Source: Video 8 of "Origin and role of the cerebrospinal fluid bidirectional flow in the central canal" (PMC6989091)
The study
The authors inject fluorescent nanobeads into the fluid-filled brain cavities of living zebrafish embryos about 30 h after fertilization and film them to measure how CSF moves in the brain ventricles and the central canal of the spinal cord, and what drives it.

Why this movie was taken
It is part of the description of CSF motion in the brain ventricles, comparing an embryo with a beating heart and one whose heart was stopped with butanedione. Left panel: control embryo, heart beating, labelled RV (rhombencephalic ventricle). Right panel: butanedione-treated embryo, no heartbeat, labelled DV (diencephalic ventricle); the caption instead says rhombencephalic ventricle for both, so the right-hand site is unsure. The 20 nm beads mark the fluid and appear dark (contrast looks inverted). Spinning disk microscopy, 10 images per second, printed clock 0.0 to 9.9 s, replayed at 10 fps (real speed); the file repeats frames. Arrows in the left panel: rostral left, caudal right, dorsal up, ventral down. Scale bar 15 µm.

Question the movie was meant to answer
How do beads in the ventricular fluid move, and does their motion differ with and without a heartbeat?

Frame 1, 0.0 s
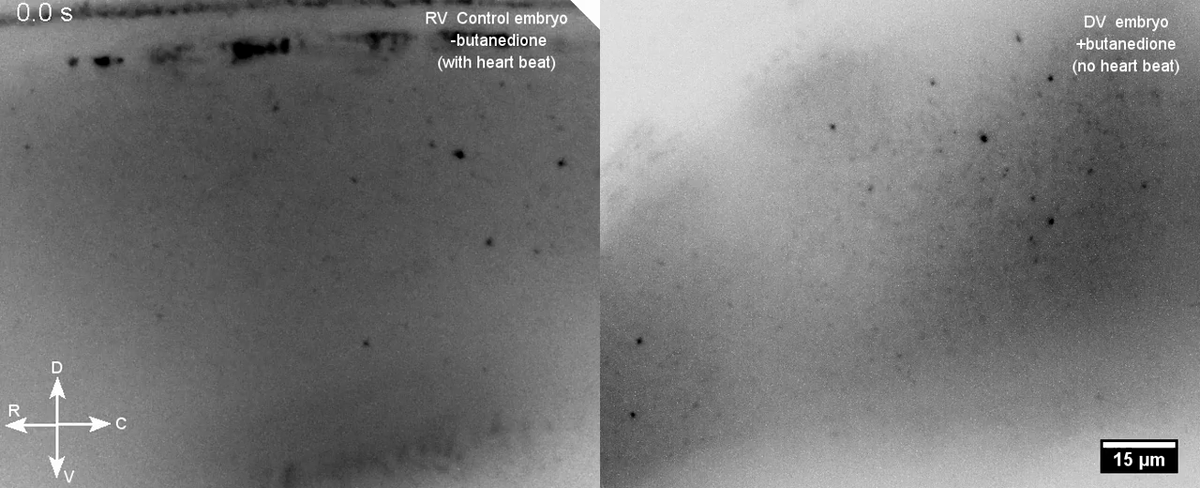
The embryo's brain ventricles are cavities lined by neuroepithelium and filled with CSF, connected with the central canal of the spinal cord; in other work at 30 h the canal branches from the ventral side of the diencephalic ventricle (PMC4915066). The fluid could be moved by several agents: pressure pulses from the heart, body movements, thermal agitation and motile cilia, although brain cilia were reported not to beat at 27 h, unlike some spinal cilia (PMC4915066). Reported heart rates at this age run from about one beat per second under anaesthetic (PMC3751826) to about three at 28 °C (PMC7005164). Butanedione stops the heart, but it acts on all muscles, so the comparison is not purely cardiac.

In both embryos the injected beads are dispersed through the CSF, as a diffuse signal with scattered discrete spots. Single 20 nm beads are far below optical resolution, so the largest, darkest spots are probably small clusters, which should diffuse more slowly than lone beads. In the control, dense patches lie along the dorsal boundary, probably beads stuck at or near the thin ventricular roof, while free-looking spots lie deeper in the lumen. The treated embryo's cavity also holds many separate spots beside a signal-poor region that is probably tissue; whether this is the diencephalic or rhombencephalic ventricle is uncertain.

One frame cannot show flow. If the heart drives the fluid, neighbouring control beads should shift together rhythmically; without it, independent Brownian jitter or steady drift should remain.

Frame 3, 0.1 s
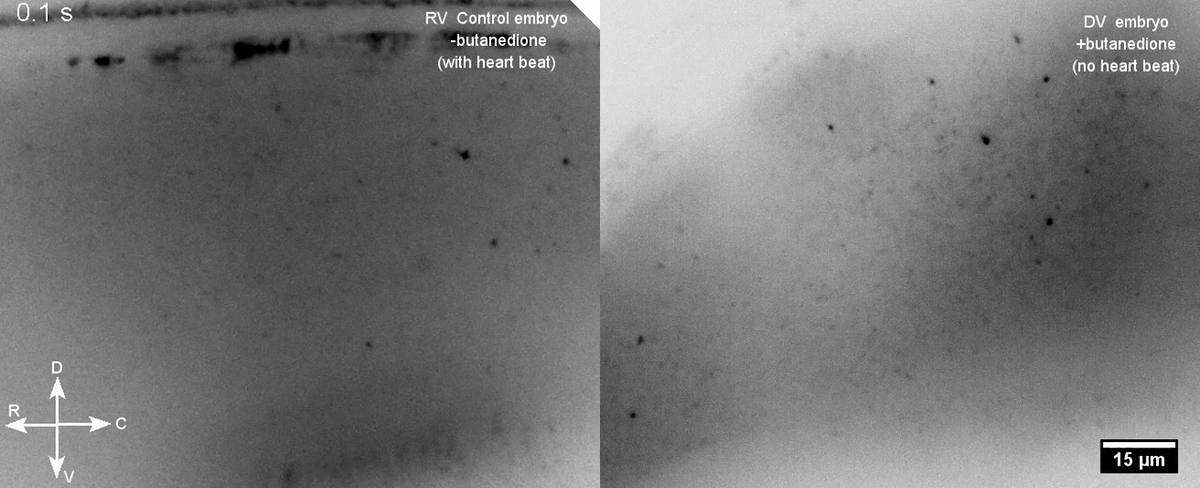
In the control embryo, the CSF is carrying its beads caudally: several well-separated spots in the lumen, mostly in the caudal half, shift together by up to about 1 µm in 0.1 s (roughly 10 µm/s). The patches at the dorsal boundary stay put, so the fluid is moving past the ventricular wall rather than the whole head being displaced. Spots do not all move equally, as expected if Brownian jitter is added to a flow that varies across the cavity. A cardiac pressure pulse could produce this shift, but so could steady, cilia-driven flow; a reversal at heartbeat rate would separate them.

In the treated embryo, neighbouring spots move about 0.2 to 1 µm in different directions, and some barely move. This lack of shared motion fits thermal agitation. The small steps also support the idea that the dark spots are clusters, since a single 20 nm bead should diffuse about 2 µm along each axis in this time.

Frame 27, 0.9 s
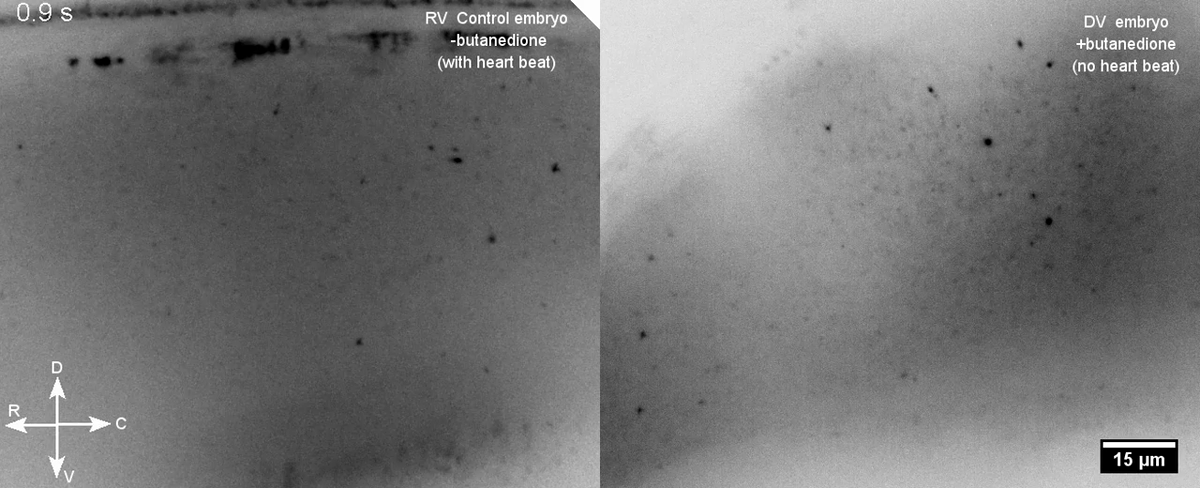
The control embryo's CSF now appears to pulse to and fro along the rostrocaudal axis, so the earlier caudal shift was one phase of an oscillation, not a steady stream. Several separated bead clusters in the caudal half of the lumen move rostrally by about 1 µm or more up to 0.5 s, rebound caudally by 0.6 to 0.7 s, then move rostrally again, while beads along the dorsal boundary stay fixed. The caudal extremes lie roughly 0.5 s apart, or about 2 Hz, within the expected heart rate. Pressure pulses from the heart could therefore be driving it, although no heartbeat is recorded here. Steady ciliary flow alone would not reverse. Some clusters end about 2 µm rostral, others almost unmoved, so residual drift varies across the cavity.

In the treated embryo, no shared reversal appears. The largest cluster barely moves, while two smaller ones travel about 1.5 and 3 µm in opposite directions. This suits size-dependent diffusion, though weak local currents could add to it.

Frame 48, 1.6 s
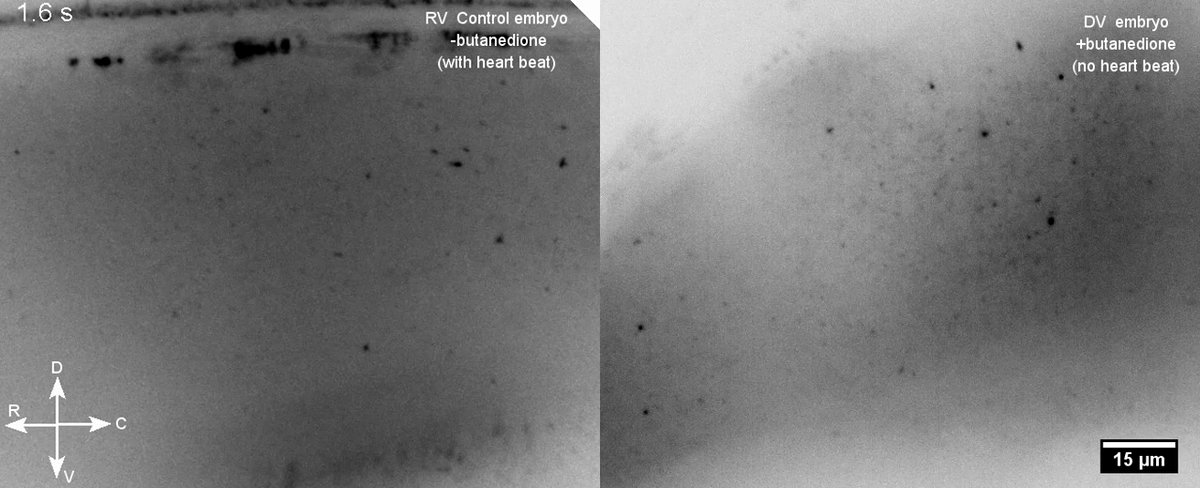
The CSF in the control embryo completes another full to-and-fro cycle, which strengthens the case for a regular drive. Well-separated clusters in the caudal half of the lumen reach a caudal extreme at about 1.1 s, retreat rostrally by 1.3 to 1.5 s, then swing caudally by about 1 µm by 1.6 s. The caudal extremes still fall about 0.5 s apart, as expected for a heartbeat-linked pressure pulse, though the link stays inferred. Compared at the same phase, two of these clusters have almost no net displacement. By contrast, one near the dorsal boundary drifts rostrally by about 2 µm, mostly after 1.1 s, perhaps carried by a slow local current or simply diffusing.

In the treated embryo, no common rhythm emerges, and most beads wander independently: the largest cluster moves less than 1 µm, and a darker one fades and shrinks, probably leaving the focal plane. The exception is the end of the cavity farthest from the main bead cloud. There, one cluster runs about 4.5 µm in a nearly straight line toward the tissue margin, at roughly 6 µm/s, and a neighbour travels about 4 µm toward the same side. Two neighbours sharing a general heading suggest a local current without a heartbeat; what drives it is not shown.

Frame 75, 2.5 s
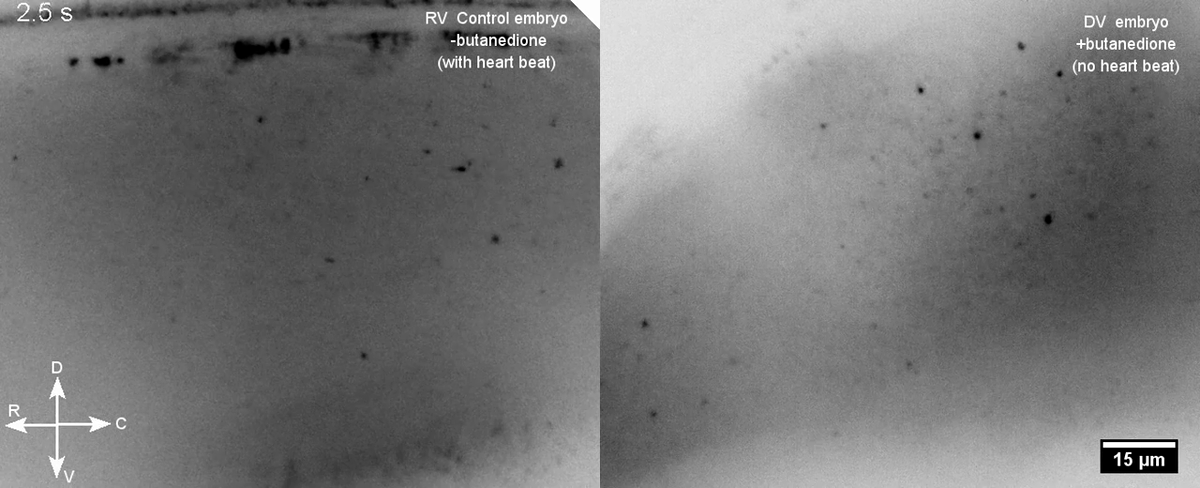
The control embryo's CSF keeps pulsing along the rostrocaudal axis, with well over 1.5 s of rhythm now seen. Clusters in the caudal half of the lumen swing rostrally by about 1 µm from 1.6-1.7 to 1.9 s, return caudally by 2.0-2.2 s, and most move rostrally again by 2.3 s, while the dorsal-boundary beads stay fixed. The roughly 0.5 s cycle persists, as a heartbeat-linked drive would predict. Several clusters also end 1-2 µm more ventral, so a slow local drift or diffusion adds to the pulse.

In the treated embryo, the fluid still shows no shared reversal, but its beads may not all be purely diffusing. At the far end of the cavity, the straight-running cluster covers another 3 µm toward the tissue margin by 2.1 s before it is lost. In the main bead cloud, three clusters in the upper part drift gradually one way by about 1.5-2 µm, while others farther down the cavity drift about 1-1.5 µm roughly the opposite way. A weak circulation left once the heart stops would do this, but in so few clusters so could chance; the largest moves less than 1 µm. Cilia are a doubtful source, since brain cilia were reported not to beat at this stage (PMC4915066).

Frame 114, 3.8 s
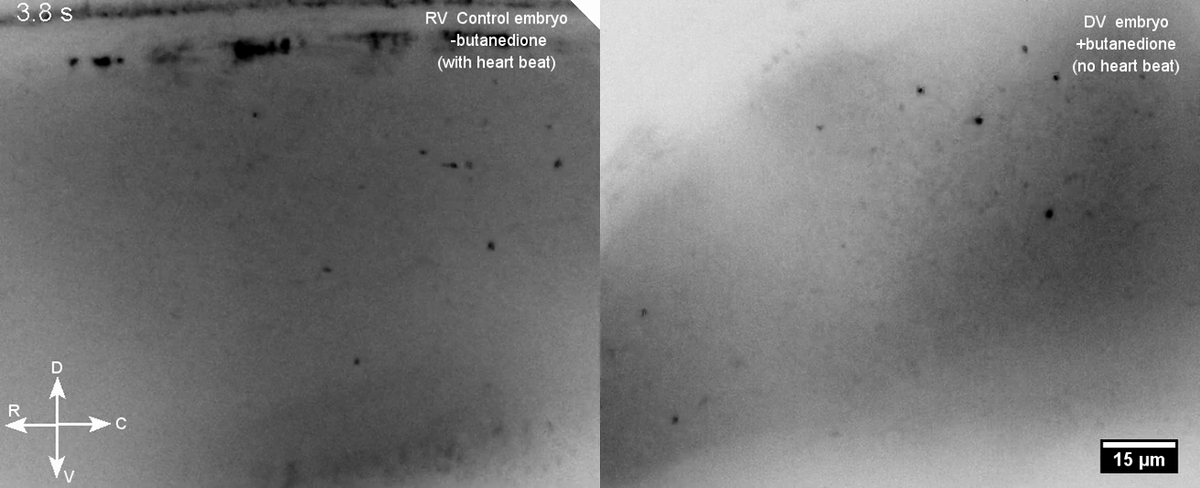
The control embryo's CSF keeps its heartbeat-like pulse. Clusters spread through the caudal half of the lumen sit caudally at 2.7, 3.1 and 3.5 s and about 1 µm rostrally at 2.9, 3.3 and 3.8 s, consistent with the earlier 2 Hz rhythm. At matching phases most have little net rostrocaudal drift, but a faint rostral spot advances caudally by about 2.5 µm before disappearing, probably out of focus. Two touching clusters also separate to about 4 µm, so local shear or diffusion disperses beads within the shared pulse.

In the treated embryo, still without a common reversal, the persistent motion sits at the end of the cavity away from the main bead cloud. One cluster there travels over 4 µm in a nearly constant direction, and another about 20 µm away moves 2.5 µm roughly at right angles, each continuing its own earlier course. Steps this consistent exceed what their jitter should produce, which favours a local current that bends along the cavity wall; its source is unknown. In the main cloud, the largest cluster and another drift 1-3 µm in the second direction, but others merely wander, as diffusion would allow.

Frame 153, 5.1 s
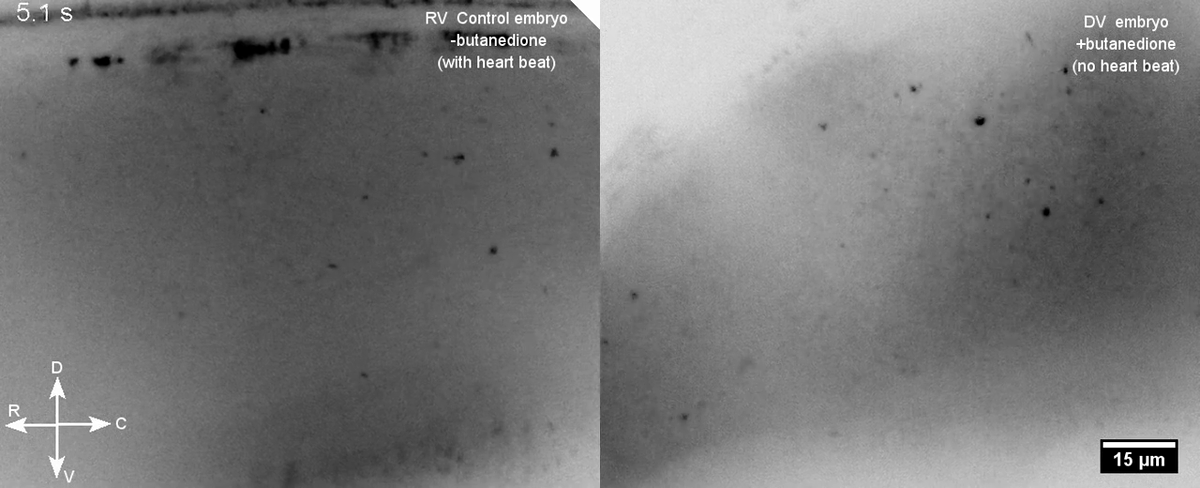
The control embryo's CSF still pulses to and fro, with slower, uncoordinated displacements of single clusters underneath. Several clusters in the lumen shift caudally by up to 1 µm by 4.0 s, fall back by 4.3 s, lie caudally again at about 4.5 s and rostrally by 4.8 s, then swing caudally once more by 5.0 s, so the 0.5 s rhythm is unbroken. The deepest tracked cluster follows each swing, yet ends about 3 µm ventral and 1.5 µm caudal. The two clusters that had separated to 4 µm lie almost together again, so diffusion or motion at different depths explains that pair better than steady dispersal by shear.

In the treated embryo, no shared reversal appears. At the far end of the cavity, one cluster advances about 4 µm in a nearly constant direction, favouring a local current, while another about 20 µm away moves 2 µm along its own different course. Between 4.4 and 4.9 s, several small clusters sharpen around the largest, which moves less than 1 µm. They are probably entering the focal plane, by diffusion or slow flow in depth.

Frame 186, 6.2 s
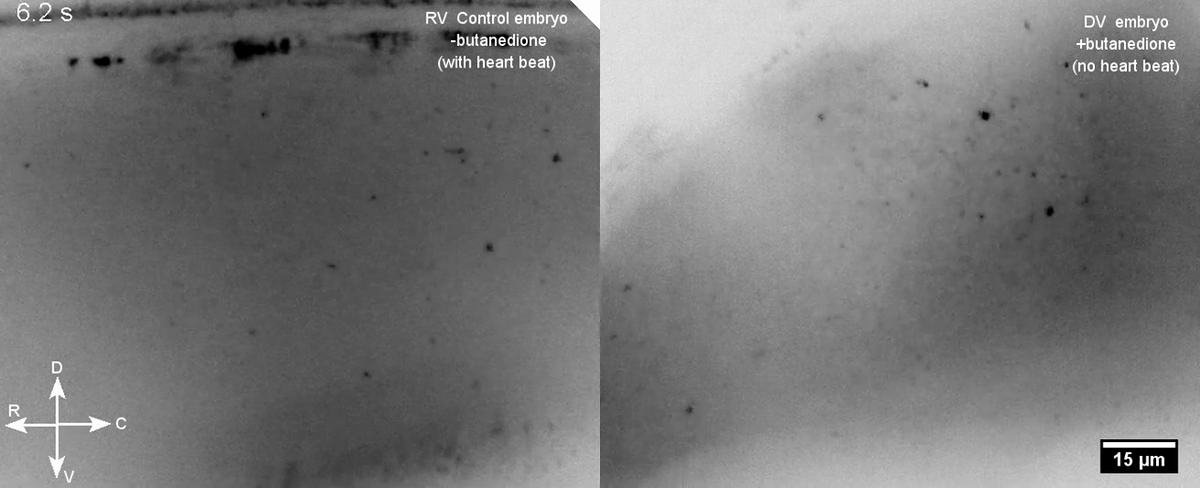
The control embryo's CSF runs through about two more to-and-fro cycles, so the drive has stayed regular for more than 6 s. Separated clusters swing rostrally by 5.3 s, move back caudally by 5.4-5.6 s, then lie rostrally again at 5.8 s. By 6.0 s, three caudal or mid-lumen clusters have surged 1-2 µm caudally, and they fall back by 6.2 s, while dorsal-boundary beads stay fixed. The roughly 0.48 s cycle still suits a cardiac pulse. The deepest tracked cluster also swings by about 1 µm in step with the others, so the pulse reaches well into the ventral part of the lumen.

In the treated embryo, the fluid still lacks a shared reversal. One small cluster drifts about 3 µm steadily after 5.4 s, while the largest, nearby, moves less than 1 µm roughly the opposite way. Several distant clusters shift 1.5-2.5 µm with a common directional component but at different moments, which argues against a synchronous pulse and leaves weak currents or diffusion.

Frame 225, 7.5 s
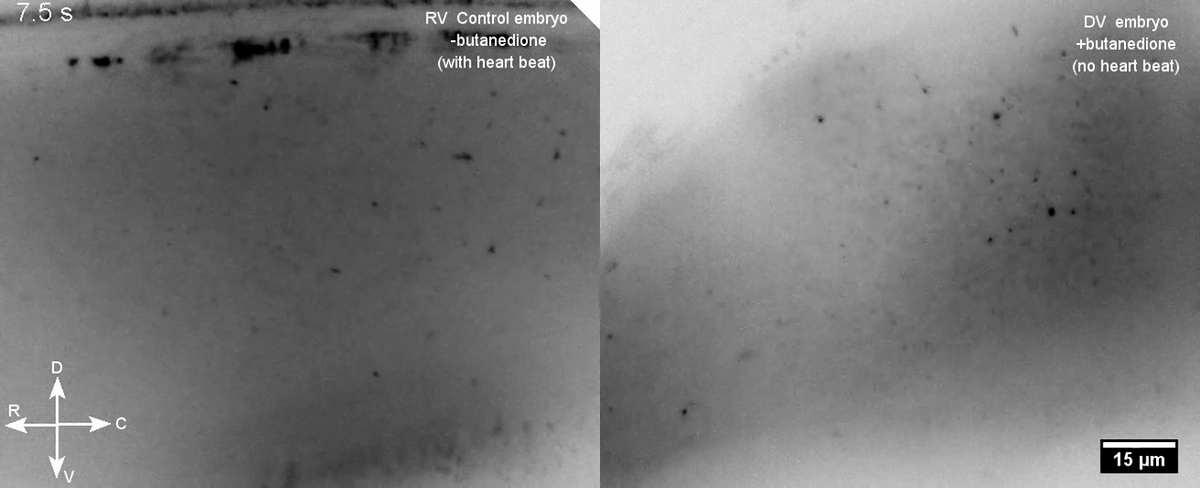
The control embryo's CSF keeps pulsing in step. Most clusters in the lumen swing caudally by up to about 1 µm by 6.4 s, lie rostrally again by 6.7-6.8 s, go caudally at 6.9-7.0 s, fall back by 7.2 s and swing caudally once more by 7.4 s. The deepest tracked cluster and a far rostral one both end about 2 µm caudal, but almost half of that is the pulse itself, because the interval starts near a rostral extreme and ends just after a caudal one; about 1 µm is left for drift or diffusion. A cluster sharpens just beneath the fixed dorsal beads, probably entering the focal plane.

In the treated embryo, the fluid shows no common reversal. One small cluster near the largest travels about 5 µm in a nearly constant direction, and one at the far end of the cavity moves a similar distance roughly the opposite way, continuing the course it has held before. A large cluster sits still until 6.8 s, then drifts over 2 µm and fades, while the largest moves less than 0.5 µm. The long-lived course at the far end suits a local, heart-independent current of unknown source; in the main bead cloud, diffusion could account for the rest.

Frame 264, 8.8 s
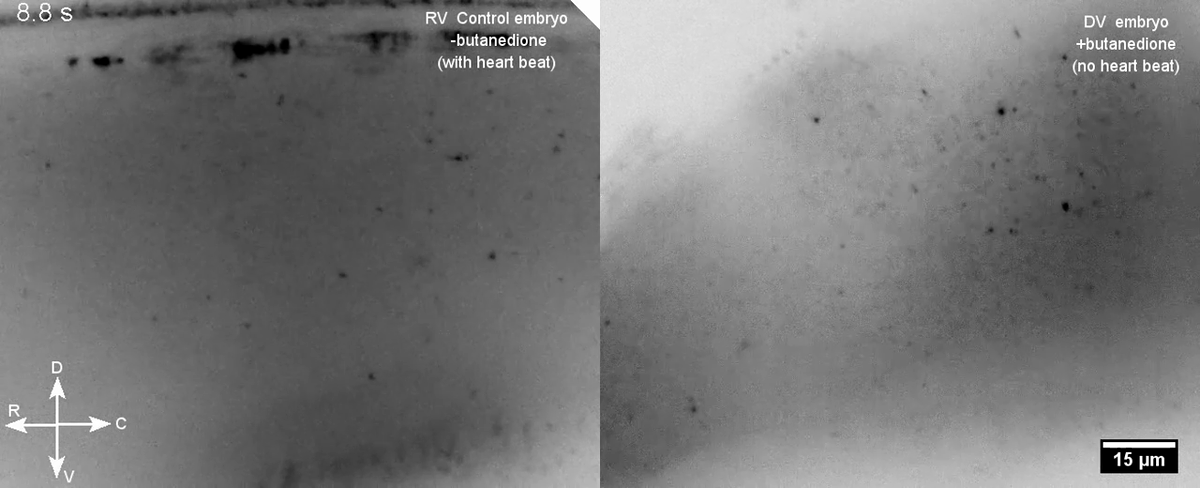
The control embryo's CSF keeps reversing: separated clusters lie rostrally at 7.7 s, swing 1-2 µm caudally by 7.9 s and fall back by 8.1-8.2 s, with dorsal-boundary beads fixed. They lie caudally again at 8.4 and 8.8-8.9 s, so the cycle continues unchanged. Beneath the pulse the clusters do not move together: two mid-lumen ones and a far rostral one end 1-1.5 µm more ventral, while two near the roof and one near the caudal edge end 1-1.5 µm more dorsal. Independent diffusion fits this mixture better than a shared slow current.

In the treated embryo, the largest cluster is carried about 3 µm, mostly after 7.9 s and without reversing. A small neighbour moves the same way between 7.9 and 8.3 s before fading, while a cluster some 20 µm away advances just over 1 µm and others wander or return, so in the main bead cloud a weak local current or a large diffusive excursion are both possible. At the far end of the cavity, the directed motion persists: two clusters move about 3 µm along the tissue margin on the course seen earlier, and another low in the cavity travels over 4 µm along it. That favours a heart-independent current confined to this region.

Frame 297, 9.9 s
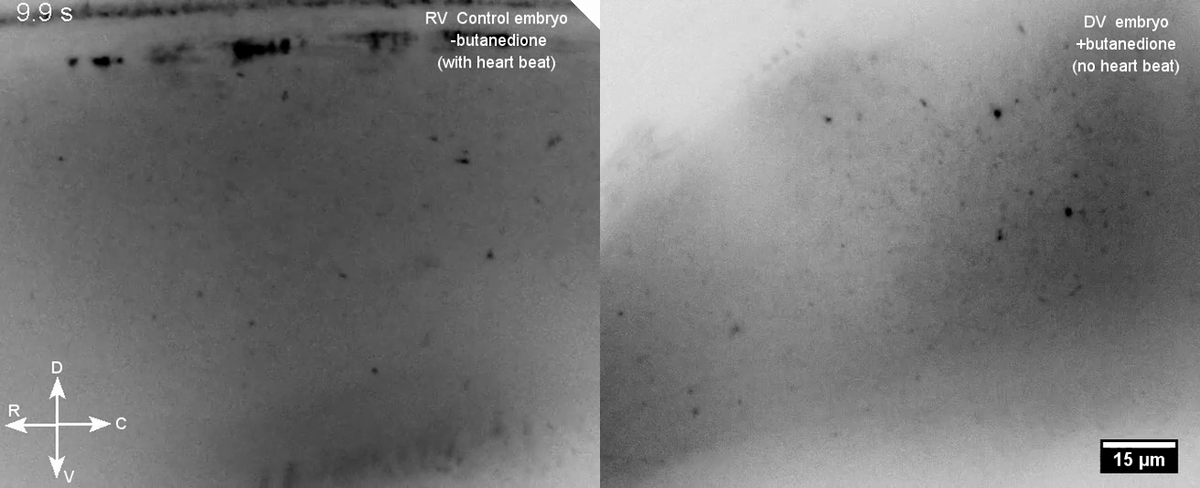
The control embryo's CSF keeps reversing to the end: separated mid-lumen clusters shift rostrally by 9.2 s, move back by 9.3-9.4 s, lie rostrally at 9.6-9.7 s and swing 1-1.5 µm caudally by 9.8-9.9 s, while the dorsal-boundary beads stay fixed. A far rostral cluster also advances nearly 3 µm caudally. Slower displacements remain individual: the deepest cluster ends about 1 µm dorsal, while mid-lumen neighbours hardly change depth.

In the treated embryo, one cluster low in the cavity, toward the far end, drifts about 3.5 µm steadily, whereas the largest moves out, returns and ends just over 1 µm away. Two clusters close from about 4.5 µm until they overlap, perhaps at different depths. In the main bead cloud diffusion alone could explain this; at the far end a weak local current remains the better reading.

Across the movie, only the embryo with a heartbeat shows synchronous pulsing, at 2.1 Hz, whereas the treated embryo's beads share no motion beyond chance from one image to the next. This supports a cardiac drive, but one embryo each, possibly different ventricles and butanedione's wider effects limit the conclusion.

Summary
The embryo's CSF fills cavities lined by neuroepithelium and can be moved by pressure pulses, body movements, thermal agitation and, where they beat, cilia. In the control embryo, separated bead clusters first shift caudally together (0.0-0.1 s), then reverse by 0.5 s. This to-and-fro motion runs along the rostrocaudal axis only, repeats every 0.48 s through 9.9 s, and measures about 1-1.4 µm peak to peak in the middle of the lumen. It shrinks toward the roof, where beads at the dorsal boundary stay fixed, so the fluid moves past the tissue. At matching phases most clusters show little net rostrocaudal displacement, so the pulse mainly shuttles CSF locally. Slower individual displacements, mostly compatible with diffusion, add to it: the deepest tracked cluster ends nearly 6 µm ventral of its start.

In the butanedione-treated embryo, the CSF shows no common rhythm. In the main bead cloud, clusters move as independent random walkers. At the far end of the cavity, however, several follow steady courses at about 1-6 µm/s; two of them cover about 13 and 20 µm during the movie. This local current does not need a heartbeat, and its source is not shown.

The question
The movie answers partly. The motion clearly differs: control clusters share a 2.1 Hz oscillation, seen best at 0.0-0.9, 1.1-1.6, 2.7-3.8 and 7.7-8.1 s, which makes up about half of the variance of their rostrocaudal steps, whereas the treated embryo's clusters share no motion beyond chance from one image to the next. Another embryo of the same study, filmed across its brain ventricles, pulses rostrocaudally at about 1.5 Hz with almost no net rostrocaudal flow. The rhythm lies within reported heart rates (about one per second at 30 h under anaesthetic, PMC3751826, to three at 28 °C, PMC7005164), and its absence with butanedione supports a cardiac drive. That cause remains inferred, because no heartbeat is recorded alongside, only one embryo represents each condition, the ventricles may differ, and butanedione acts on all muscles and has other targets (PMC4915066).

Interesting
First, a directed current persists at one end of the treated embryo's cavity, bending along the tissue margin, while clusters about 10 µm farther into the lumen hardly drift. I have good confidence in the motion and little in the cause. Brain cilia were reported immotile at 27 h, though under butanedione too (PMC4915066); residual flow from the injection is another option. Tracking in butanedione-treated cilia mutants, at several times after injection, would test this.

Second, the control pulse is graded with depth: about a third of the average amplitude within 5 µm of the roof, rising to about 1.4 times the average some 40 µm below it, and near the average again for the deepest clusters. Viscous drag at a no-slip wall would give such a profile, with moderate confidence because depth along the optical axis is unknown. Volumetric velocity mapping with heartbeat recording would show amplitude and phase at each position.

Third, dense bead patches stay fixed at the dorsal boundary throughout. The beads may stick to the roof or be taken up by its cells. Their immobility is certain, the cause is not; a membrane marker, differently coated beads and blocked endocytosis could separate these options.

